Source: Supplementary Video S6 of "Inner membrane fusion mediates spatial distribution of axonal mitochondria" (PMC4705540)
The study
The authors film mitochondria in single motor neuron axons in the segmental nerves of dissected third-instar Drosophila larvae. They track movement, size and shape by image analysis, and study how fusion and fission relate to where mitochondria lie along the axon.

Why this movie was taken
It belongs to a photobleaching assay used as an independent check on the image analysis. The larva is a control (SG26-Gal4 driving UAS-mito-GFP, no knockdown). White signal is mito-GFP in mitochondria. A region about 500 µm from the ventral ganglia was bleached with a full-power 488 nm laser for under 1 min, lowering mitochondrial intensity by about 80%, then filmed for 55 min at 30 frames per minute (100x objective). This clip is a late excerpt: the printed number, in seconds, runs from 2514 to 2912, about 2 s per frame. Time zero is probably the end of bleaching, but this is not stated for the clip. Single panel; which end faces the cell body is not stated. Scale bar 5 µm.

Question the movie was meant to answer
How do the brightness, size and position of individual mitochondria in the bleached region behave over time, and do mitochondria exchange fluorescent content?

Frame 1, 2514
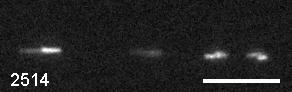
This is a stretch of one larval motor axon, a narrow cytoplasmic tube in which mitochondria supply ATP and buffer calcium far from the cell body. From other work, kinesin-1, linked through Milton and Miro, carries mitochondria outward along microtubules and dynein carries them back, while many stay parked. Marf and Opa1 fuse their outer and inner membranes; Drp1 divides them. Mito-GFP fills the matrix, so bleaching gives the resident mitochondria a dim tag. If a bright organelle truly fuses with a dim one, GFP should spread through the shared matrix, typically within seconds; mere contact should leave the two unequal.

About 42 minutes in, if the clock starts at bleaching, the axon holds a mixed population. The dim mitochondrion mid-axon, about 2 µm long, is probably a bleached resident, showing that import of new GFP has not restored it. The two brighter ones, each about 1.5 µm, probably arrived from unbleached axon, though their arrival is not shown. Near the opposite end, a bright mitochondrion about 1.3 µm long lies in line with a dim one of similar length. The sharp step between them argues against a freely shared matrix: they are probably touching or overlapping, unfused or only just joined. This pair is the one to watch for content exchange.

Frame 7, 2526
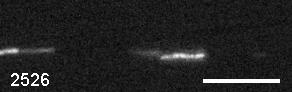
The axon's motors are carrying all three bright mitochondria the same way, while the dim, presumably bleached residents stay parked. The bright member of the pair slides about 3 µm along its dim neighbour, roughly 0.25 µm/s on average, and comes off the other end with the brightness step intact. The dim one barely moves, and proves to be about 2.4 µm long, having been partly hidden. This favours passing on a neighbouring microtubule without matrix exchange, so my "only just joined" alternative now looks unlikely.

Farther along the axon, the leading bright mitochondrion stretches to about 2.1 µm with a dimmer rear, then by 2518 its front 1.2 µm moves off alone. The rear stays behind and forms one dim stretch about 2.7 µm long with the trailing mitochondrion. This could be fission, or two stacked organelles pulling apart, since the leader already looked stepped at 2514. The front piece compacts to a spot and slows, probably by tilting or bunching at an obstacle, and the others catch up into a continuous stretch nearly 3 µm long. All were bright, so the GFP cannot distinguish fusion from end-to-end contact. This stretch abuts the dim mid-axon resident, which has not brightened. A very faint mitochondrion, probably another bleached resident, is exposed behind them.

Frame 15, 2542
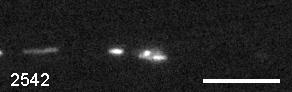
Transport now runs both ways in this axon. The mitochondrion that passed the first dim resident has nearly left the field, while a small, moderately bright one crosses the same resident in the opposite direction. It pauses there, then runs on at about 0.8 µm/s. The resident keeps its length and dimness, so this too looks like passage without exchange rather than a fragment budding off. Opposite directions imply that both kinesin and dynein are active, though which carries which is unknown.

Meanwhile the bright stretch bunches into a compact cluster about 1.8 µm long, still drifting its original way, and a small mitochondrion comes off its front. That could be fission or two unfused neighbours separating. It meets the oncoming one and they now form a single brighter spot: overlap or fusion, to be tested by whether they separate again. The mid-axon resident is no longer distinguishable, probably hidden or shifted within the cluster; brightening by exchange is not excluded.

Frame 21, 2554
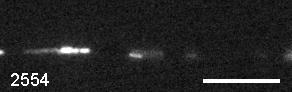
The crowded cluster comes apart and its bright members move off in single file, so much of that cluster was overlap rather than one fused organelle. Three bright mitochondria, each about 0.7 to 1.1 µm long, become distinct. The rear one runs at about 0.5 µm/s, the leader at half that, so they close up into a bright stretch about 2 µm long. That is less than their summed lengths and brightest at the front, which suggests stacking, although fusion between bright partners would be hard to recognise.

The mid-axon resident reappears, still dim, with a moderately bright mitochondrion sliding past one end. This argues against the exchange I left open.

A faint mitochondrion leaves the cluster the other way, then backs up slightly. It could be the earlier oncoming one having crossed, but it looks dimmer and its path is unresolved, so that meeting remains undecided.

The train now abuts the first dim resident, which has not clearly brightened: a fresh exchange test. Another mitochondrion appears at the far edge.

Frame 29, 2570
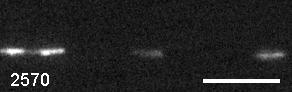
The axon's bright mitochondria are passing both dim residents and leaving them dim, so contact again shows no clear matrix exchange. The mid-axon resident stays parked, about 1.9 µm long, while the moderately bright one slides off its end and then runs at about 0.4 µm/s. A dim segment of the first resident still shows between the bright mitochondria crossing it, which answers last note's test, though part of it is covered.

The stacked train pulls apart into separate units, confirming that much of it was overlap. The units then bunch again into two bright stretches; fusion between these bright partners cannot be excluded. Uneven speeds, probably from fluctuating motor engagement or obstacles, make them catch up and separate.

The faint mitochondrion resumes its opposite run, then is lost near the new arrival, which has stopped where a very faint resident lay, so that contact is unresolved. Another briefly enters ahead of the train; whether it backed out or merged into view is unclear.

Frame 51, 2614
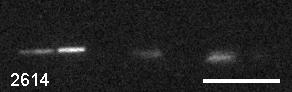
The axon clears the bright train: its mitochondria bunch at the edge of the field and are gone within about 20 s. The first resident, now uncovered, is still dim and about 2.1 µm long, so this prolonged contact left no obvious GFP transfer. It is not permanently anchored either. It is carried about 0.6 µm with the train between roughly 2580 and 2590, while the last bright members still touch its end. It then creeps about 0.8 µm the other way and is nearly back in place by 2614. Dragging against an elastic tether would give this carry and return, though weak engagement of its own motors is possible.

A bright mitochondrion about 1.8 µm long then enters from the train's exit side, against the train's polarity. Between 2610 and 2614 it runs straight over that resident at about 0.9 µm/s and leaves it dim, another passage without clear exchange.

The recent arrival had only paused. It advances about 3 µm with the train's polarity, quickly at first and then nearly stalling, and leaves a very faint resident behind, which argues against exchange there too. It looks broader and dimmer, either from defocus or because the lost faint mitochondrion lies alongside. The mid-axon resident stays parked and dim, with the bright one and the arrival now on either side.

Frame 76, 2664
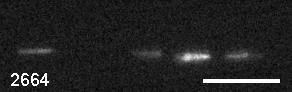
The axon has just run a strong exchange test, and the mid-axon resident shows no clear GFP gain. The bright mitochondrion, running against the train's polarity, leaves the first resident at about 0.8 µm/s but brakes to about 0.3 µm/s as it rides over the mid-axon resident. It stops almost exactly in register with it for about 26 s, long enough for matrix GFP to mix had they fused. It then leaves at about 0.4 µm/s or faster, and the resident reappears still dim and about 1.8 µm long, with its summed signal within a few percent of its earlier value. The stop was probably motor disengagement, tethering or crowding, though contact at the outer membranes is possible.

The earlier arrival resumes creeping the opposite way, so the two meet: one bright stretch about 2 µm long now lies where they overlap. Overlap or fusion is undecided until they separate.

A new dim mitochondrion also enters with the train's polarity, crosses the very faint resident's position and nearly stalls. A faint tail there is probably that resident, still unbrightened.

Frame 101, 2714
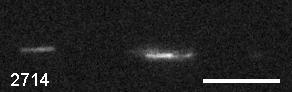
The axon resolves last note's undecided meeting as a passage. The stretch splits into two bright mitochondria moving opposite ways, so much of it was overlap, though a very brief fusion cannot be excluded. The one running against the train's polarity crosses the dim newcomer, making a brighter spot, and exits at about 0.4 µm/s. The newcomer re-emerges with no lasting GFP gain. The very faint resident is exposed too, still parked and barely visible, which confirms that the faint tail was a separate organelle.

The earlier arrival, sharp again, creeps the other way at about 0.05 µm/s, and the newcomer catches up behind it. They form a line about 3.2 µm long, roughly their summed lengths, with a brightness step that favours end-to-end contact over a shared matrix. The arrival now lies over part of the mid-axon resident, whose exposed end remains dim and slightly offset, as if on a parallel track. Exchange there awaits separation. The first resident stays parked and dim.

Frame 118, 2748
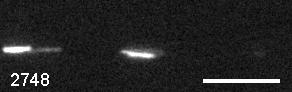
The axon separates two mitochondria that only looked joined. A clear gap opens between the earlier arrival and the dim newcomer by 2720, supporting end-to-end contact without lasting fusion. The newcomer then jumps about 1.3 µm in 4 s and rides up onto the slowly creeping arrival. Between 2730 and 2748 they form one stretch, finally brighter and about 2.2 µm long, with a dimmer shoulder along its side and trailing end. Stacking plus sharper focus, or fusion, could explain this; the shoulder, probably part of the newcomer or the covered mid-axon resident, argues against all three sharing one matrix. Exchange there remains untested.

A very bright mitochondrion about 1.8 µm long, presumably from unbleached axon, has entered between 2742 and 2748 from the train's exit side, running against its polarity at 0.3 µm/s or more. It meets the first resident with a steep brightness step, so there is no sign of mixing yet. That resident has shifted about 0.4 µm the same way, mostly around this encounter, perhaps by being pushed.

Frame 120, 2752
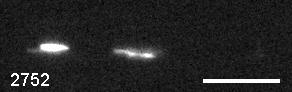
The very bright mitochondrion is running straight over the first resident, against the train's polarity, at about 0.7 µm/s and then 0.5 µm/s, which is typical of sustained motor-driven transport. The resident's far end holds still as the bright one covers it, and by 2752 a dim tail shows behind the runner, where the resident's opposite end should lie. That tail is most likely the parked resident, not material drawn off the runner. It has not brightened and the runner keeps its length, so this again favours passage without matrix exchange. It also weakens my idea that the resident was being pushed.

Ahead, the stacked stretch lengthens from about 2.3 to 2.8 µm as a dimmer end slides about 0.4 µm with the train's polarity, leaving two brighter spots behind. This favours stacked mitochondria starting to slide apart, though stretching of a fused organelle, or a tilt out of focus, remains possible. The runner is now less than 3 µm away.

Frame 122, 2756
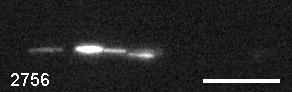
The axon completes another passage without clear exchange. The very bright mitochondrion runs clear of the first resident at a steady 0.5 to 0.6 µm/s, still about 1.8 µm long. The gap opening behind it confirms that the dim tail was the parked resident, now fully exposed at about 2.2 µm, in place and still dim.

Ahead, the stacked stretch is coming apart. Its front part slides with the train's polarity at up to about 0.2 µm/s, toward the runner, while the rear part stays put. By 2756 a narrow gap and a sideways step divide them, favouring separate organelles on parallel paths over stretching or tilt, although fission after a brief fusion is not excluded. The rear part, brightest near its trailing end, may still combine the mid-axon resident with another mitochondrion, so exchange there stays untested.

The runner now meets the front piece end to end. The brightness step is steep, with no sign of mixing yet, but contact is too recent to judge.

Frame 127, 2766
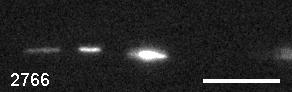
The axon lets two mitochondria pass in opposite directions. The very bright runner continues against the train's polarity at about 0.5 µm/s and covers the front piece by 2760. By 2762 the piece emerges behind it, and it then accelerates the other way to nearly 0.3 µm/s, still about 1.4 µm long. Its independent movement confirms that it is separate from the rear part, and both transport directions are active within about a micrometre.

The piece emerges somewhat brighter, the first possible sign of GFP gain here. Yet most of the brightening comes after a gap has opened, when no GFP could be passing, so sharper focus is more likely; brief fusion is not excluded, because the runner is too bright to show a small loss.

The runner then slows to roughly 0.3 µm/s over the rear part. By 2766 a dim tail lies where that part's near end was, probably one of the mitochondria stacked there, so exchange awaits separation. The first resident stays dim and shifts back about 0.2 µm. A blurred mitochondrion, probably out of focus, enters from the train's entry side.

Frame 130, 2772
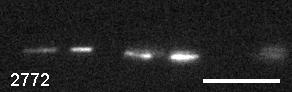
The axon completes another passage without clear exchange. The very bright runner leaves the rear part, starting near 0.2 µm/s and then reaching about 0.4 µm/s once its trailing end is clear, which suggests that crowding or tethering held it back. It is still about 1.8 µm long. The rear part reappears in place, also about 1.8 µm long and brightest at the end nearest the departing runner, as it was before the encounter. This uneven brightness argues against matrix mixing and fits a bright mitochondrion stacked over part of a dim one. A faint patch just beyond it lies within the mid-axon resident's old place, so it is probably that resident's uncovered end, still dim. Exchange between those two remains untested until they separate.

The front piece slows to about 0.1 µm/s and approaches the parked first resident, which stays dim; less than a micrometre separates them, setting up another test. Meanwhile the blurred newcomer, probably out of focus, advances with the train's polarity at roughly 0.2 µm/s, on course to meet the runner.

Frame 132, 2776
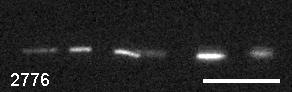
The axon now exposes a parked dim mitochondrion as the brighter one covering it slides off with the train's polarity at about 0.2 µm/s. The mobile one stays about 1.7 µm long while the dim one's far end holds still and its visible length grows to roughly 1.7 µm. That favours separation of two stacked organelles over stretching or fission. The exposed one remains dim, so contact left no obvious GFP gain. By length and position it is most likely the mid-axon resident. The mobile mitochondrion's brightest zone shifts to its leading end, perhaps through lost overlap or tilt.

The runner keeps about 0.4 µm/s the opposite way, toward the newcomer, which advances at about 0.2 µm/s; about 1.5 µm still separates them. The front piece has nearly stalled short of the first resident, leaving that test pending.

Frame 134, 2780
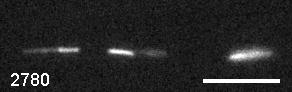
The axon brings its opposing cargoes into contact, giving the most promising exchange candidate so far. The runner speeds up to nearly 0.7 µm/s, then slows to about 0.4 µm/s as it meets the newcomer, which has stalled. They form one stretch about 2.9 µm long, shorter than their summed lengths, so they partly overlap. Instead of the steep step seen in earlier encounters, brightness now grades from the runner's trailing end toward the newcomer, and the runner itself looks broader and dimmer. Matrix mixing after fusion could do this, but so could overlap plus the runner tilting out of focus; separation must decide.

The mobile mitochondrion slows below 0.1 µm/s as it clears the parked dim one, which now spans about 1.9 µm. That length strengthens its identification as the mid-axon resident, still without obvious GFP gain.

The front piece resumes at about 0.3 µm/s and reaches the first resident with a clear brightness step, so there is no sign of mixing yet.

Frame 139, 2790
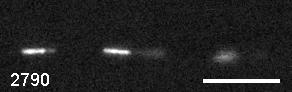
The axon resolves its most promising exchange candidate so far as another passage. The runner and newcomer overlap completely at 2782, forming one compact, very bright body about 2 µm long, and by 2786 they separate in their original directions. The runner leaves the field still much brighter at roughly 0.5 µm/s, and the newcomer emerges dim and blurred, advancing at nearly 0.4 µm/s. Such unequal brightness argues against full matrix mixing, so the earlier gradient probably came from overlap and defocus. The newcomer's summed signal is somewhat higher afterward, by roughly a third, but both pass out of focus and other mitochondria here fluctuate as much, so a partial transfer stays undecided. The newcomer's earlier stall was therefore temporary, perhaps caused by crowding.

The front piece rides over the first resident at about 0.24 µm/s, keeping its length of about 1.5 µm. The resident's far end holds still as it is covered, and by 2790 its opposite end reappears behind, still dim, so there is again no sign of shared matrix.

The mobile mitochondrion stays stalled until about 2786, then edges forward by 0.2 to 0.3 µm. The mid-axon resident it left remains parked and dim.

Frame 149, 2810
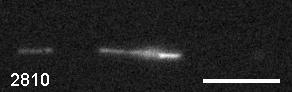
The axon now shows two mitochondria sharing their matrix. The bright mobile mitochondrion and the long-dim mid-axon resident had lain end to end, still unequal, until 2798. From 2800 the mobile one dims while the resident brightens, and their brightness step nearly disappears. Both stay in place with their outlines unchanged. By 2804 the mobile one has lost about 40% of its summed GFP and the resident has more than doubled, while their total stays within a few percent. The newcomer is still separated by a gap then, so it is not the source. By 2810 the mobile one has lost more than half. Fusion that opens a matrix pore, letting GFP flow into the resident over several seconds, explains this best. Opposing focus changes would not conserve the total so closely, and sliding of one over the other would move the outlines. Earlier contacts without exchange show that touching alone is not enough; in cultured cortical neurons only about one contact in 14 leads to fusion (PMC3876985).

The newcomer sharpens, probably coming into focus, and slows from about 0.25 to 0.1 µm/s. By 2810 it meets the resident with a distinct step and no sign of mixing yet. The front piece leaves the field, and the first resident is fully exposed, still dim: another passage without clear exchange. A slight constriction now shows near one of its ends.

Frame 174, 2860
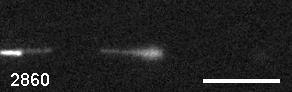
The axon sends the newcomer across the fused pair, and the resident keeps the GFP it gained. The newcomer slides over the pair at about 0.25 to 0.3 µm/s, briefly forming one very bright body, then emerges compact, sharp and about 1.5 µm long with about as much signal as it brought. Once it is clear, the mid-axon resident's place still holds about three times its signal before 2800. The mobile mitochondrion's place holds roughly a third of what it had, and the pair's total is almost unchanged. So the newcomer did not supply the gain, and a passing overlap or focus change cannot explain it.

The pair stays parked and continuous but looks unequal: a thin, faint segment runs into a broad, brighter one. A shared matrix can look like this, because a wider mitochondrion holds more GFP per length at the same concentration. The broad part keeps the resident's width, and no narrow bright core lies over it, which argues against the mobile mitochondrion having slipped back on top.

The newcomer continues at roughly 0.2 µm/s over the first resident, whose dim ends show on both sides during the overlap and which is again dim once mostly exposed. Around 2832 that resident shows a clearer constriction near one end, the first sign that it may be dividing or may be two abutting organelles.

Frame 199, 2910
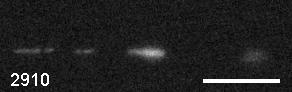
The axon now divides the fused pair. The faint segment and the broad mid-axon resident stay continuous until a gap opens between them at about 2870 to 2876, some 70 s after GFP began to flow. The thin segment, about 1.3 µm long, then creeps about 1.7 µm with the train's polarity by 2910, roughly 0.05 µm/s, while the tapered resident stays parked. The resident holds its gained GFP after separation, still about three times its signal before 2800, and no overlying bright organelle is left to account for it. The sequence is therefore most likely fusion, matrix sharing and fission, with lasting recovery of a bleached mitochondrion. The gap lies inside the stretch the mobile mitochondrion used to fill, and the departing piece is about 0.5 µm shorter than it was, so the resident seems to have kept part of its partner. The departing piece's faintness fits its thin calibre after sharing. From other work, Drp1 constricts and cuts mitochondria (PMC3876985); it is not labelled here.

The first resident is uncovered again and still dim after the newcomer's exit. Its constriction deepens to a lasting gap near one end, setting off a piece about 0.6 µm long. This could be a second fission, or two abutting bleached mitochondria easing apart.

A blurred mitochondrion, probably out of focus, enters by 2902 at about 0.3 µm/s with the train's polarity and now covers the very faint resident's site; that encounter is unresolved.

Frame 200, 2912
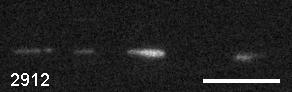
The axon keeps importing mitochondria as the clip ends. The blurred newcomer advances with the train's polarity, its leading end by about 0.4 µm and its brightest part by about 0.7 µm in 2 s. That fits motor transport at roughly 0.2 to 0.35 µm/s. It also becomes compact and sharper, about 1.3 µm long, most likely by coming into focus, so its brightening does not signal GFP gain. A very faint tail now trails it, probably the very faint resident being uncovered without obvious GFP gain, though the newcomer's own defocused end is possible. This encounter ends before full separation.

The other mitochondria barely change. The mid-axon resident stays bright and separate from the faint segment, so the GFP it gained through fusion outlasts the fission by about 40 s. The narrow gap near the first resident's end persists, but whether it marks fission or two separating neighbours remains open. Across this excerpt, most contacts were passages with no visible exchange, one gave a lasting transfer, and brief or small transfers could be missed.

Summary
This motor axon works as a two-way transport line around parked mitochondria. Motors, from other work kinesin-1 and dynein, move brighter mitochondria, probably from unbleached axon, past dim, presumably bleached residents. From 2514 to about 2600 a train moved one way, bunching and separating, while smaller mitochondria ran against it. The residents mostly stayed put; the first was carried about 0.6 µm with the departing train and crept back.

Later traffic was sparser. One bright mitochondrion stopped over the mid-axon resident for about 26 s before 2664, then left it dim. A very bright runner crossed the field against the train's polarity between 2748 and about 2786, passing several mitochondria, usually at 0.4 to 0.7 µm/s. From 2800 a bright mobile mitochondrion lying end to end with the mid-axon resident dimmed as the resident brightened, with their total signal conserved. At about 2870 to 2876 a gap opened, and a thin, faint piece crept away. The resident stayed about three times brighter than before to the end, so fusion, matrix sharing and fission are the likely sequence. The first resident was still dim at 2912, with a narrow gap near one end.

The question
The movie answers much of it. Position: some mitochondria park while others move both ways, pausing and passing. Size stays mostly near 1.3 to 2.4 µm, and many apparent joins prove to be overlap when they separate. Brightness: residents do not recover on their own. The first resident stays dim through repeated encounters and even loses about a fifth of its signal, perhaps by imaging bleaching.

Mitochondria can exchange content. Between 2798 and about 2812 the mobile partner lost more than half its GFP to the mid-axon resident, which went from about a quarter to three quarters of the pair's signal once mixing was complete. The gain survived both a passing newcomer and the later separation. Recovery is therefore abrupt and tied to one fusion event. Most other contacts left no visible transfer, though small ones could be missed because of focus changes and overlap. The excerpt lacks pre-bleach and early frames, so it cannot show the full 55 min, and fusion and fission proteins are not labelled.

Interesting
1. Fusion is selective. The mid-axon resident ignored the train, a 26 s stop by a bright mitochondrion before 2664, and tens of seconds of contact with its eventual partner, then fused end to end at 2800. End-to-end geometry, tethering time or the partner's state could decide. In cultured cortical neurons about one contact in 14 leads to fusion (PMC3876985). Confidence in selectivity is good, in its cause low. Labelled Marf and Opa1 with many scored contacts would test it, and dOpa1 knockdown should remove the transfers.

2. The division at about 2870 to 2876 did not restore the original partners. The departing piece is about 0.5 µm shorter than the mobile mitochondrion was, and the resident gained a tapered end, so material as well as GFP may be redistributed. Confidence is moderate because lengths are near the resolution limit. Two-colour matrix labels would show who keeps what.

3. A constriction near one end of the first resident recurs from about 2806, is plain at 2832, and becomes a lasting gap setting off a piece about 0.6 µm long. It could be slow fission of a parked mitochondrion or two neighbours easing apart. Confidence in fission is low. Drp1 and outer-membrane labels, or photoactivated matrix GFP spreading across the site beforehand, would test it.

